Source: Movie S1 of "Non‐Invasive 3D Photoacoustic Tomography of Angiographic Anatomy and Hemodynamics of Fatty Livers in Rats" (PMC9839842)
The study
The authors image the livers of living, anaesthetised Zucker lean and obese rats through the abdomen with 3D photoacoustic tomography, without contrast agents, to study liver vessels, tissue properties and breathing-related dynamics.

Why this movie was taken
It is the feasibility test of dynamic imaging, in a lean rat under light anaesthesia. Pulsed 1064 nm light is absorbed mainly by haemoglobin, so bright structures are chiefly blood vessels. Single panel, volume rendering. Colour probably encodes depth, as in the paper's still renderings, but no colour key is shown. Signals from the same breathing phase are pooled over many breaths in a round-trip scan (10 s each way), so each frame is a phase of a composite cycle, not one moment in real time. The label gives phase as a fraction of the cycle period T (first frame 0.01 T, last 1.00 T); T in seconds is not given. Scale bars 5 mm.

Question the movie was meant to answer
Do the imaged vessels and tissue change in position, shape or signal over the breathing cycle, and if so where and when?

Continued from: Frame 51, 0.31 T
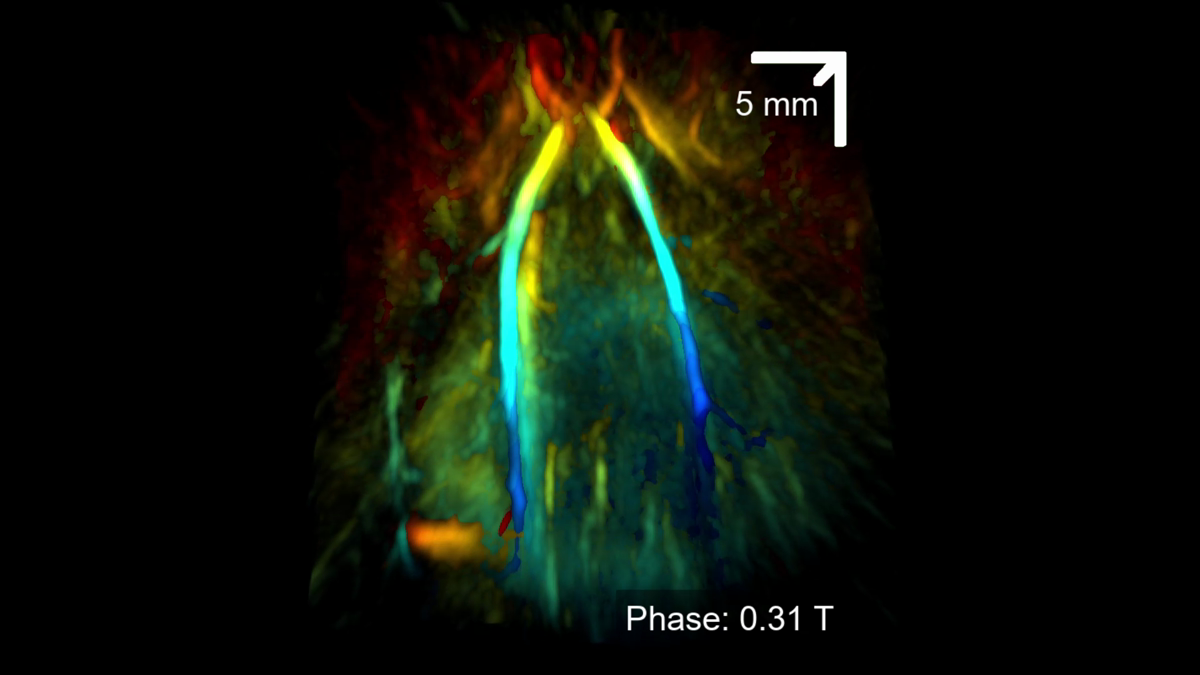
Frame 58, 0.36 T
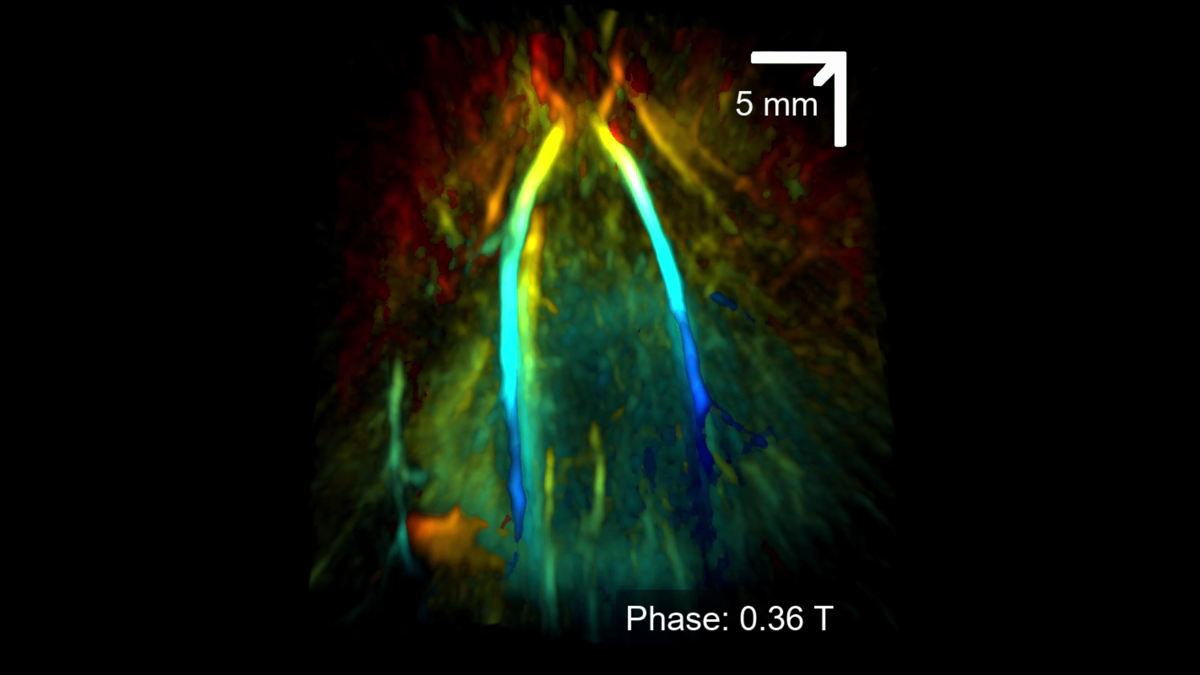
The upper abdomen is at its turning point. The heads of both trunks hold near their greatest tailward displacement, but the deep patch has begun to return: its brightest part moves headward by about 0.4 mm and its upper edge by about 0.3 mm. The branched trunk's depth code also starts to slip back headward near the ribs. If the tailward push was inspiration, deep tissue is now starting its recoil, slightly ahead of the wall. The unbranched trunk's bright end slips tailward by about 0.3 mm without a change of course, so that tip probably reflects local tilt or threshold crossing.

Outside the branched trunk, a diffuse strand gradually narrows into a bright, tapered one, while the inner strand stays bright and the long flank strand sharpens. Opposite, the oblique strand also narrows and extends farther outward, although its short fork limb fades. Sharpening on both sides at once fits tissue that is briefly almost still, so pooled breaths agree; it does not require vessels to fill.

The deep band broadens into a ragged patch reaching toward the branched trunk. That weakens my suggestion that it is a vessel: an obliquely cut surface of deeper tissue, perhaps liver, is more plausible, though unproven.

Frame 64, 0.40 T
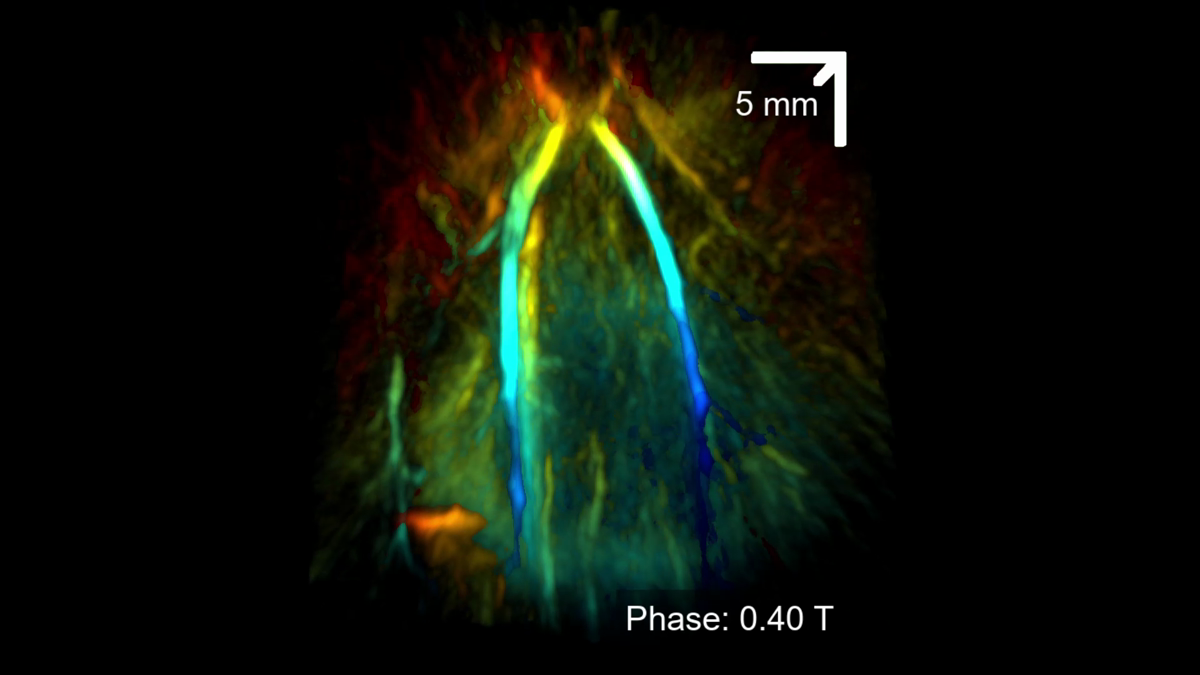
The headward abdominal wall has begun to return. Along the branched trunk the depth code slides headward by about 1-1.5 mm and along the other by about 0.5-0.9 mm, undoing the earlier tilt, while the trunk heads themselves move headward by only 0.1-0.3 mm. The deep patch moves the same way by another 0.3 mm. Wall and deep tissue are thus recoiling together, with tilt leading the sideways and tailward displacement of the trunks. If the outward phase was inspiration, this is early expiration, though phase zero remains unstated.

Around the side branch's root, the branched trunk gradually dims and widens, and its headward stretch splits into a faint outer strand and a brighter inner one, much as at 0.11-0.15 T. Doubling in both the outward and the return stage is what breaths pooled from two trunk positions would give while the wall moves, although an artery-and-vein pair could also be re-overlapping. The other trunk, whose course hardly shifts sideways, stays single.

The side branch itself lengthens and sharpens, so the dimming at its root is probably overlap or tilt rather than blood loss. Tailward, the trunks become more continuous, partly reversing the fragmentation at 0.15 T. The deep patch thins again into a wedge.

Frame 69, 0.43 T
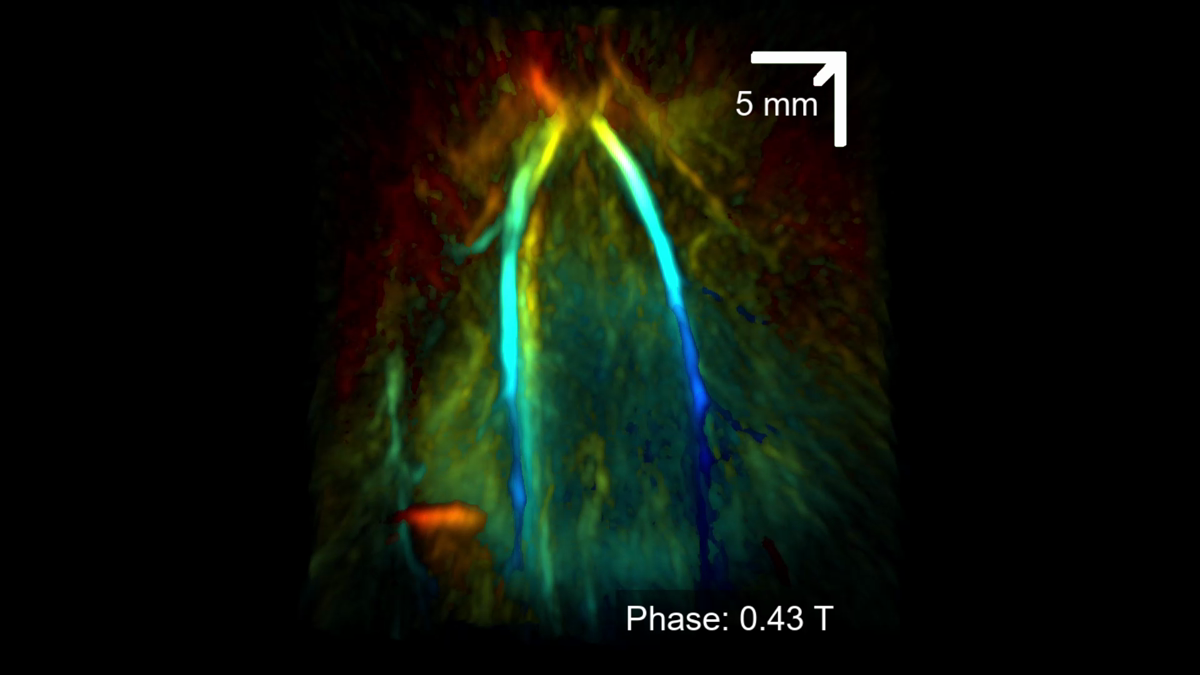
The headward wall is retracing its earlier deformation in reverse. Both trunk heads move headward by about 0.2 mm, and the branched trunk's depth code slides back by a further 0.5-1 mm. Between 0.11 and 0.19 T that trunk's outer strand faded into the inner one; now the outer strand strengthens while the inner narrows and dims. The side branch, which had broken up from its tip, steadily lengthens outward by about 1 mm. The strand exchange fits one trunk with breaths pooled from two positions better than an artery and vein, since it runs backwards as the wall returns. The branch's regrowth is probably renewed alignment, not refilling.

Deep tissue returns with the wall: the wedge moves headward by about 0.2 mm, flattens into a blunt bar and shifts depth code back toward its starting value.

Recovery remains regional: the midline strand opens into a loop and the oblique strand outside the unbranched trunk fades, which fits layers passing through overlap again. Retracing makes a return phase likely. Whether it is expiration depends on the unstated phase zero, but wall and deep tissue recoiling together after a tailward push fit a relaxing diaphragm.

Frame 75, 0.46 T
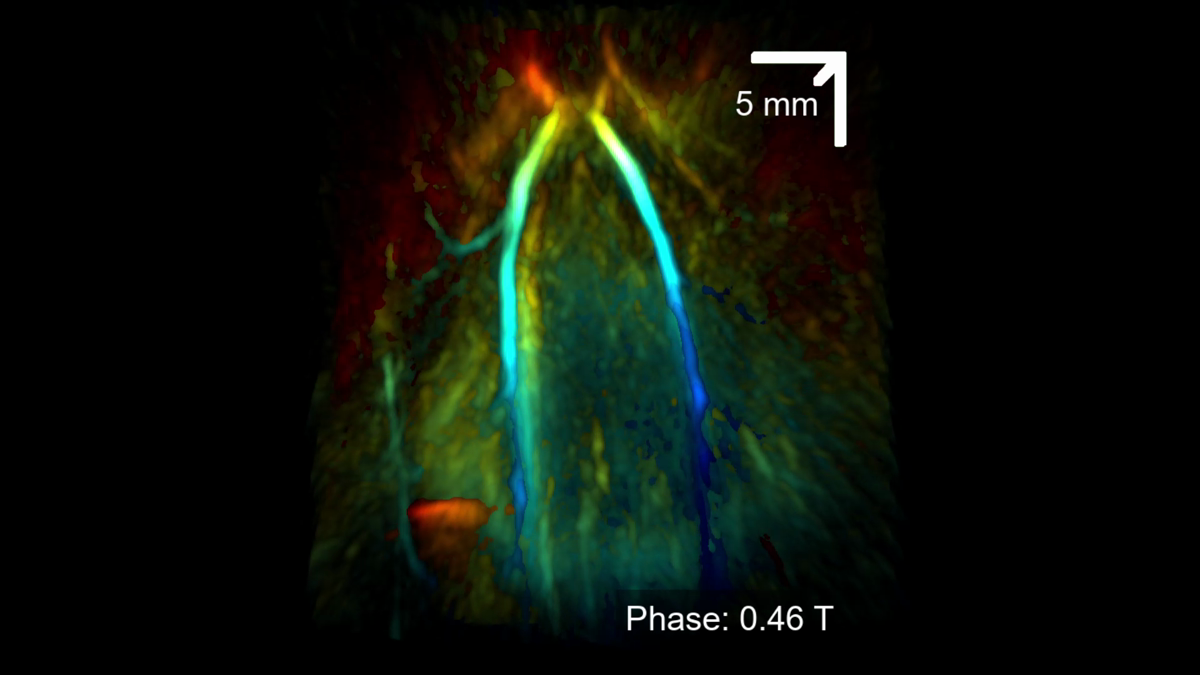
The headward abdominal wall now moves back close to its starting position. Both trunks' bright headward ends shift headward, by about 0.5 mm in the branched one and 0.3 mm in the other, and the vessel bends behind them by about 0.2-0.3 mm, while their tailward lengths barely move. The branched trunk's inner headward strand fades into the outer one, leaving a single sharp vessel that has also moved back away from the midline. Breaths pooled from two trunk positions, now converging, explain this more simply than an artery and vein, though a pair could have re-overlapped.

The side branch regains its forked tip, much as at 0.01 T. Such recovery in the sequence's reverse order points to tissue returning, not vessels refilling. If the earlier tailward shift was inspiration, this is probably expiratory recoil, but phase zero remains unstated.

The deep patch accompanies the wall, moving headward by another 0.2-0.3 mm as the bar becomes a flat-topped wedge, so deep tissue and wall are returning together at this stage. Finer recovery is uneven: the midline loop closes into a single strand, while the outer part of the strand outside the unbranched trunk keeps fading.

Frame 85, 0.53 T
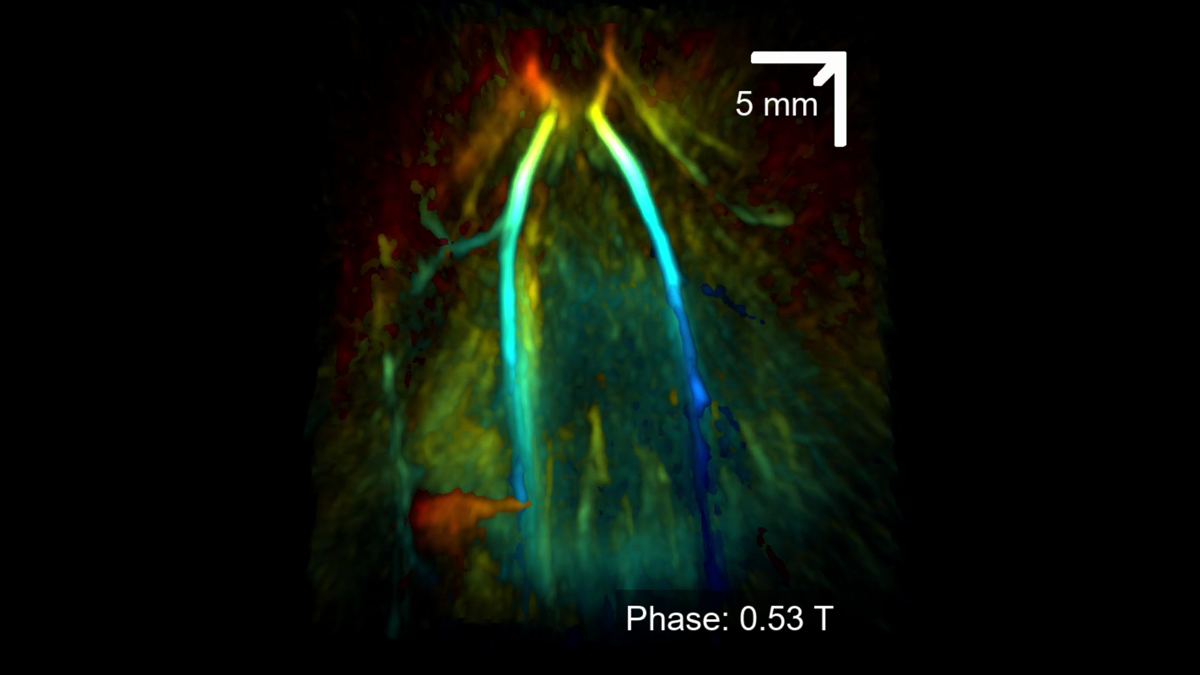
The headward abdominal wall has almost stopped returning: both epigastric trunks stay single and sharp, and their headward ends move by only about 0.1-0.2 mm. Fine vessels recover on both flanks, so the wall is probably near a pause in which pooled breaths align well. Outside the unbranched trunk, the oblique strand brightens, forks and regains the depth code it had at 0.01 T, and beyond its tailward tip another short vessel appears and lengthens outward. This reverses the fading I noted there. If the earlier tailward shift was inspiration, this would fit an expiratory pause, though phase zero remains unstated.

The deep patch also comes to rest: it moves headward by only 0.1-0.2 mm more, ending close to its starting position. It extends a point that reaches the branched trunk. At the same time that trunk's bright tailward length shortens by about 1 mm and its lower part blends with the inner strand, without a change of course. A weakened trunk signal would let the deep tissue show through, so the point need not mean that deep tissue is sliding; whether the patch is liver or another structure remains unresolved.

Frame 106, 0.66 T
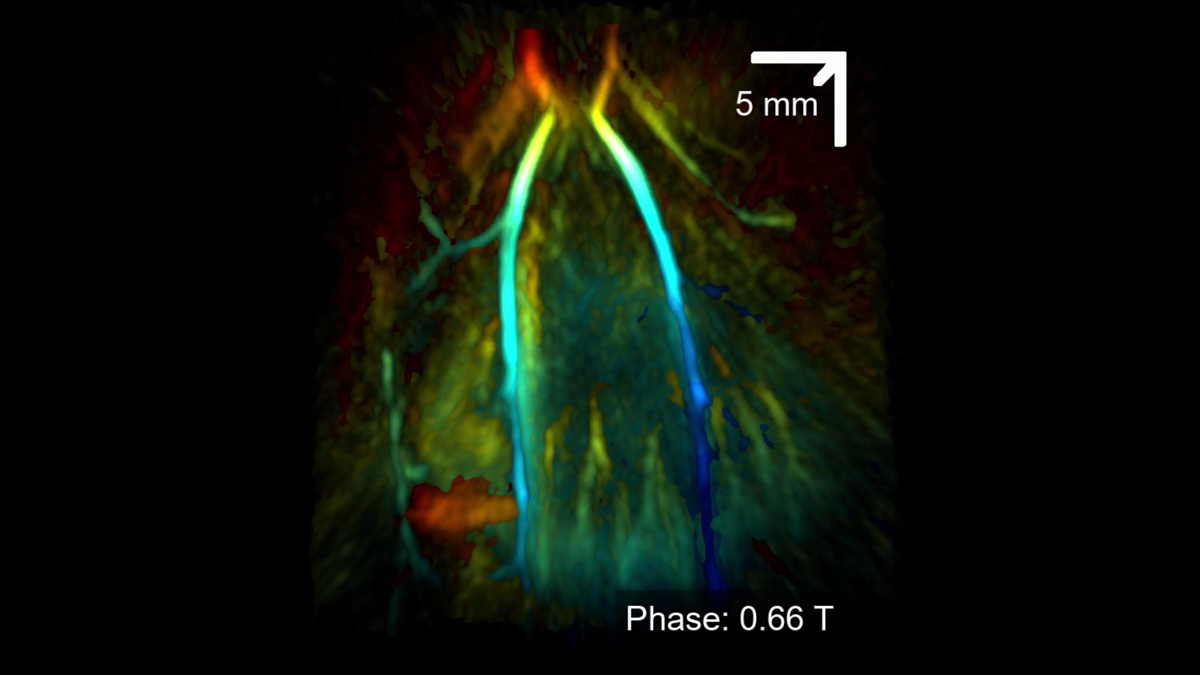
The upper abdominal wall has settled into a quiet phase: both epigastric trunks hold their course to within about 0.1-0.2 mm for 0.13 T, while vessels sharpen gradually throughout the wall. The branched trunk's bright length regrows tailward by nearly 2 mm and its lower part becomes continuous, undoing the shortening at 0.53 T. Its headward end also fills in. Outside the unbranched trunk, the oblique strand joins the short vessel beyond its tip, so these are probably one vessel.

Such broad, one-way sharpening without displacement suggests that tissue is nearly still and pooled breaths agree, rather than that vessels are filling. In anaesthetised, free-breathing rats, time spent at end-expiration is a distinct part of the breath (PMC5269405), which fits, though phase zero remains unstated.

The deep patch's point no longer crosses the branched trunk; the patch now ends bluntly at its edge as the trunk brightens, which supports masking by the stronger trunk signal. The patch's upper edge extends headward and becomes more ragged, but its lower edge hardly follows, so this is growth of the visible area more than movement of deep tissue.

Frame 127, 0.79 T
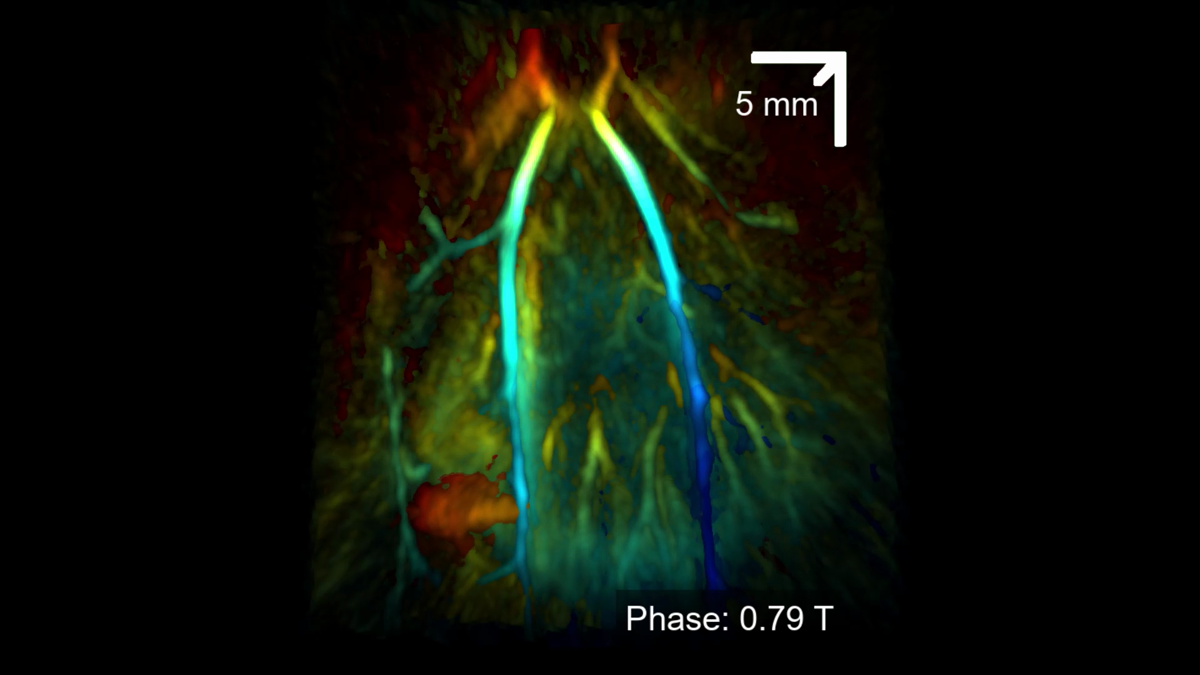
The upper abdominal wall remains in its quiet phase, now lasting about a quarter of the cycle: both epigastric trunks and the branched trunk's side branch hold their courses to within about 0.1 mm. Fine vessels keep emerging, now mainly toward the midline and tailward. A thin strand about 2 mm long gradually appears on the unbranched trunk's inner side and seems to join it, though its different depth code leaves a simple crossing possible. Outside that trunk, diffuse streaks resolve into oblique, partly forked strands, and a short twig sharpens at the branched trunk's tailward end.

Gradual sharpening beside still trunks again favours well-matched breaths over vessel filling, and the long rest fits an end-expiratory pause, though phase zero remains unstated. Recovery is not universal, as faint strands between the headward trunks dim.

The deep patch thickens and rounds while the neighbouring trunk stays constant, so masking by that trunk cannot explain this change. Its centre shifts by only about 0.1 mm as its area grows by about a quarter, so more of its weak signal is probably crossing the display threshold; deep tissue shows no clear displacement.

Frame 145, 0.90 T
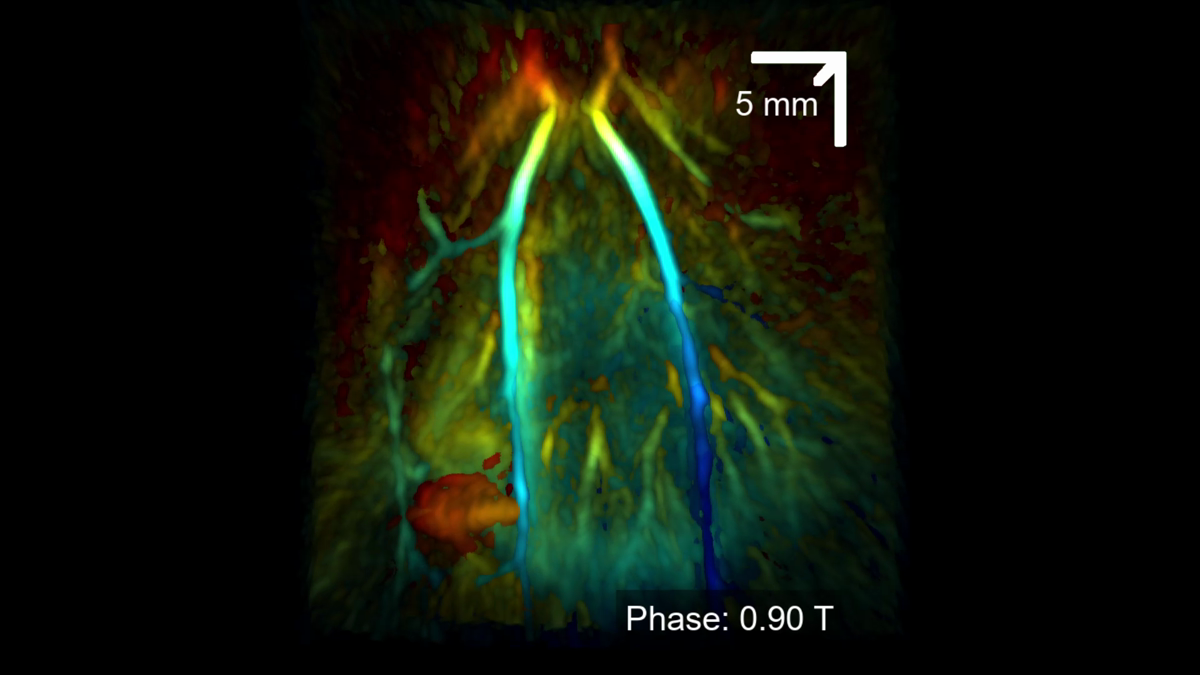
The upper abdominal wall remains at rest: both epigastric trunks hold their courses to within about 0.1 mm, extending the quiet phase to more than a third of the cycle. That still fits an end-expiratory pause, with no sign yet of the next breath displacing the wall.

Fine vessels no longer recover together. Outside the unbranched trunk, the oblique strand brightens along its length but loses its link to the short vessel beyond it, and the newly seen inner strand breaks up. The side branch persists, and one limb of its fork even lengthens headward. With the trunks so steady, vessel emptying or wall motion is unlikely. The surrounding tissue becomes both brighter and grainier across most of the field, so fewer or less well-matched breaths, or a change in display scaling, probably contribute this late in the cycle.

The deep patch grows slightly, gaining a rounded edge and a larger detached fragment, without shifting its centre, while weak deep signal spreads elsewhere. This again favours threshold crossing over movement of deep tissue.

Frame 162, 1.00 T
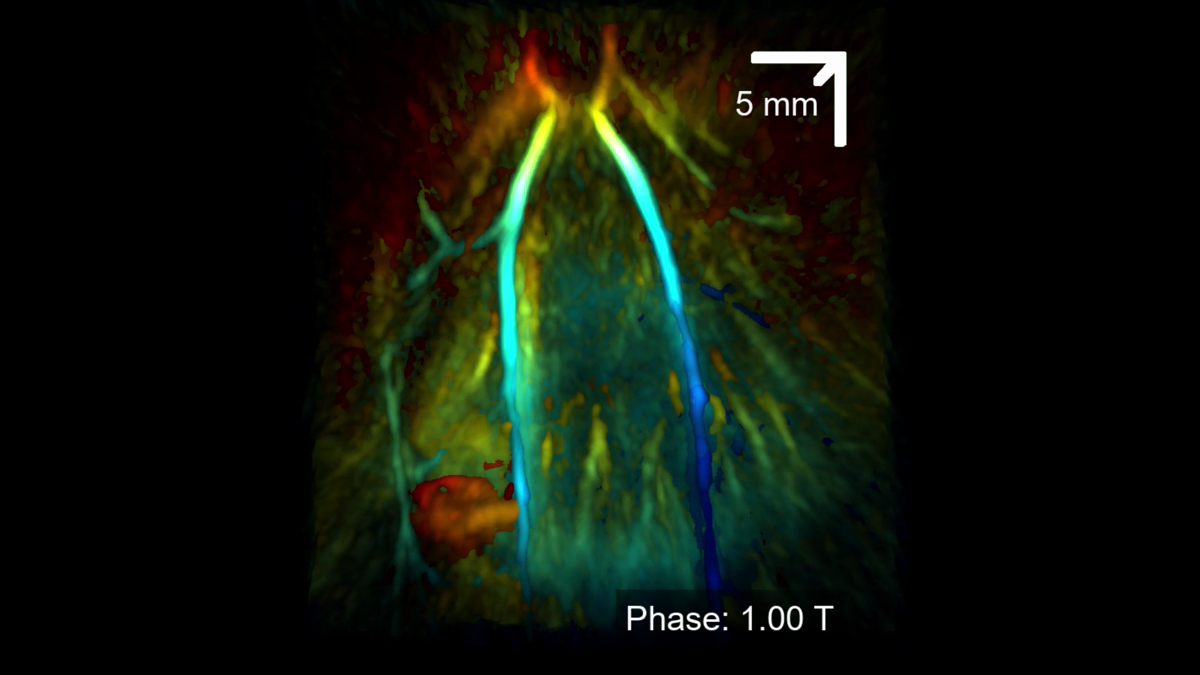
The upper abdominal wall ends the cycle still at rest: both epigastric trunks hold their courses to within about 0.1 mm, so clear trunk displacement is confined to roughly the first half of the cycle. The deep patch likewise stays put, close to where it was at 0.01 T. A tailward-and-back excursion followed by a long rest fits inspiration, recoil and an end-expiratory pause, though phase zero remains unstated.

Fine vessels change selectively. The side branch thins and, from about 0.93 T, shows a gap near its trunk that persists to the end, while its fork remains; the strand inside the unbranched trunk dissolves, and the oblique one outside shortens. Meanwhile the long flank strand sharpens, as does the branched trunk's headward tip, and fragments beside the unbranched trunk gather into two oblique pieces. This mixture weakens my 0.90 T suggestion of fewer or poorly matched breaths throughout, although the overall brightness that had risen also falls back. Slight tilt before the next breath could change layer overlap, but threshold crossing by weak signals remains possible. The side branch has probably not emptied.

